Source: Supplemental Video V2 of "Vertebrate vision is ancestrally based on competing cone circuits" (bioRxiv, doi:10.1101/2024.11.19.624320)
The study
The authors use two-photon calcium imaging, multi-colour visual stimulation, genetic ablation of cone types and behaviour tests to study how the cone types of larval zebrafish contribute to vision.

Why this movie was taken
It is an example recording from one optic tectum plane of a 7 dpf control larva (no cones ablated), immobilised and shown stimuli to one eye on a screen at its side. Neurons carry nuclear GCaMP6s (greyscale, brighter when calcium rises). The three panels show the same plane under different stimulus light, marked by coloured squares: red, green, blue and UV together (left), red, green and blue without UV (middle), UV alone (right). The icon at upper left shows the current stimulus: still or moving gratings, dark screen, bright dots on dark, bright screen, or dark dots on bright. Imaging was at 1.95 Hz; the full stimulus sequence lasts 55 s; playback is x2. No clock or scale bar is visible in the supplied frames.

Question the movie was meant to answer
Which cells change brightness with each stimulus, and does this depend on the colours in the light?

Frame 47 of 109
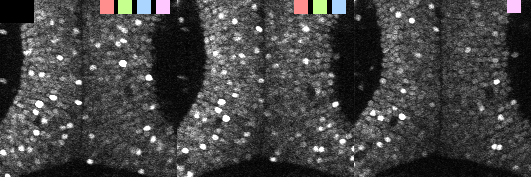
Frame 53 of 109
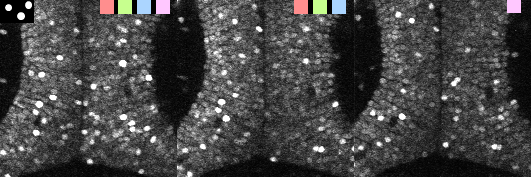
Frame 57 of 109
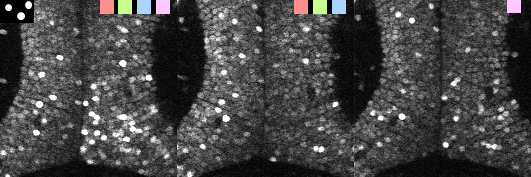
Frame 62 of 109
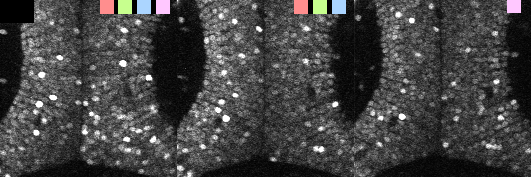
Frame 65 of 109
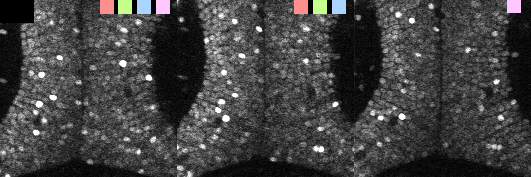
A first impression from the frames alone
Bright-dot response looks greater than the sum of its colour parts. Seen: bright dots recruit about 20 right-lobe neurons under UV alone, almost none without UV, and about 50, more brightly, under full light. Simple addition of the two partial conditions would give about 20, not 50. Inference: red, green or blue input does little alone but may amplify UV-driven activity, by bringing cells over threshold, through recurrent tectal circuits, or through an object detector that needs both. Trial variability, a contrast difference between conditions and a display or counting threshold could produce the same look. The effect goes beyond simple UV dependence, which the notes stress.

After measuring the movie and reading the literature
Full-colour dots excite more than colours summed
In one recording from one zebrafish larva, small bright moving dots in full-spectrum light excited 61 of 69 brain cells by more than the ultraviolet-only and ultraviolet-free responses added together, an effect the authors already plot and model.

What cannot be tested comes first: this is one loop per colour condition in one fish, no other movie shows the experiment, and nothing in the pixels identifies cones or the site of interaction.

When three small bright dots move on a dark screen, the tectal lobe opposite the stimulated eye responds strongly under full-spectrum light, less under UV alone and essentially not at all without UV. The posterior right lobe rose by 31, 14 and -2 grey levels respectively, 2.7 times the sum, or 2.5 times as dF/F. Among 69 nuclei chosen by anatomy alone, 61 exceeded the sum; the same test gave 31 of 62 in the unstimulated lobe, 31 of 69 in a quiet period and 37 of 69 for gratings. Detected active nuclei numbered 52, 1 and 24, or 38, 1 and 22 with heavier smoothing. Clipping is worst in full light and so understates the effect.

Some results go the other way. Cells chosen for their UV response showed no consistent gain on held-out frames (9 of 20), so the excess is not a gain shared by all UV-driven cells. The UV plane matches less well than the others. One unstimulated-lobe control, for gratings, was mildly positive (40 of 62). My earlier idea that full light mostly recruits UV-silent cells failed the anatomy-chosen test.

The best explanation is joint red- and UV-cone drive through an expansive step. The evidence is the paper's: adding red to UV raises dot responses although it barely adds UV-cone drive, and fish keeping only red or only UV cones lose them. A simple rival is a steep output on UV cones alone, because the blue LED also drives them. It needs an exponent of 1.9 and predicts a small response without UV that was not seen; the paper's blue-plus-UV condition also counts against it. Calcium readout may contribute. Recurrent tectal amplification or a conjunction detector is untested.

The finding is in the source paper. It reports 3% and 42% of full-light dot responses without UV and with UV alone across 13 fish, plots them (Figs 2, S1, 5) and fits dots with a supralinear model (Fig S4). Its population excess is smaller than in this recording, and its gratings, unlike this fish's, are weak without UV. Earlier papers, where opened, show UV dependence or spectral coding without a mixture test in the passages read. Only a per-cell sum test is left, and it is of low interest.

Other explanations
1. UV cones alone plus an expansive output. The blue LED also drives UV cones: by eye from Fig S1d, UV-cone activation is about 0.35 RGB, 0.65 UV, 1 white. Fitting white and UV needs an exponent of 1.9, which predicts RGB at 13% of white, about +4 levels; observed -2 to +1 depending on baseline. A harder threshold would fit. Against: BU gives about full UV-cone drive yet is no better than U, and RU beats U (Figs 2h, 5b). About 0.12 as sole cause.
2. Trial, state or plane difference between runs. For: white-UV anatomy matches less well, and the baseline is dimmer in UV (55 against 59). Against: gratings match between white and RGB, the UV run still has On responses (not significantly different from the sum, p=0.06), and the 13-fish data agree in direction. About 0.07 as sole cause; may inflate the size here.
3. Nonlinear calcium readout (nuclear GCaMP6s). Not excluded as contributor. Additive gratings are weak evidence against it, because they are smaller and UV gratings are near zero, which makes that an easy sum. About 0.08.
4. Display clipping or counting threshold. Against: clipping is worst in white and thresholdless means show the effect. About 0.02.
5. Recurrent tectal amplification or a conjunction detector (the reader's versions): possible sites of the expansive step; no test here separates them from retinal nonlinearity.

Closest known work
Nearest: source preprint 10.1101/2024.11.19.624320 (opened): same result, 13 control fish, ablations and a supralinear model. Left as new: only the explicit cell-by-cell sum test in one recording, which adds no new biology.
PMC7383236 (opened, passages): UV light favours paramecium capture and needs UV cones; compares UV with yellow, not their sum.
PMC7955152 (opened, passages): brain-wide UV-On, blue/green-Off, red On-Off for full-field flashes; no dots, no sum test seen.
PMC7694941 (opened, passages): neurons responding to one or several wavelengths, shown one at a time; no mixtures.
PMC7416113 (opened, passages): strike-zone ganglion cells mix UV-On with other inputs, a possible substrate; no sum test in the passages read.
PMC8669161 (abstract only): linear cone model explains about 95% of bipolar-cell responses, unlike the supralinear dot responses.

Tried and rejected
Whole-panel phase correlation between conditions (a check failed on a version error), replaced by exhaustive shift search.
First per-nucleus match with a 3-pixel maximum: UV hits (47%) did not beat random placement (41%, upper bound 56%). Realigned in a check (white-UV dot correlation 0.57; far shifts at most 0.28).
The a check result of 39 of 48 is biased because 38 seeds came from white; replaced by anatomy-chosen nuclei (61 of 69) and held-out frames.
My first-draft claim that the excess is mostly recruitment of UV-silent cells is withdrawn: the largest excess is in cells with weak-to-moderate UV responses. Even that is uncertain, since white responses at UV-hot spots of misplaced maps are already 13-50.
A left-lobe grating comparison gave 40 of 62 above the sum (p=0.017), with mean responses near zero: the test can give a mild false positive, far weaker than the dot result.

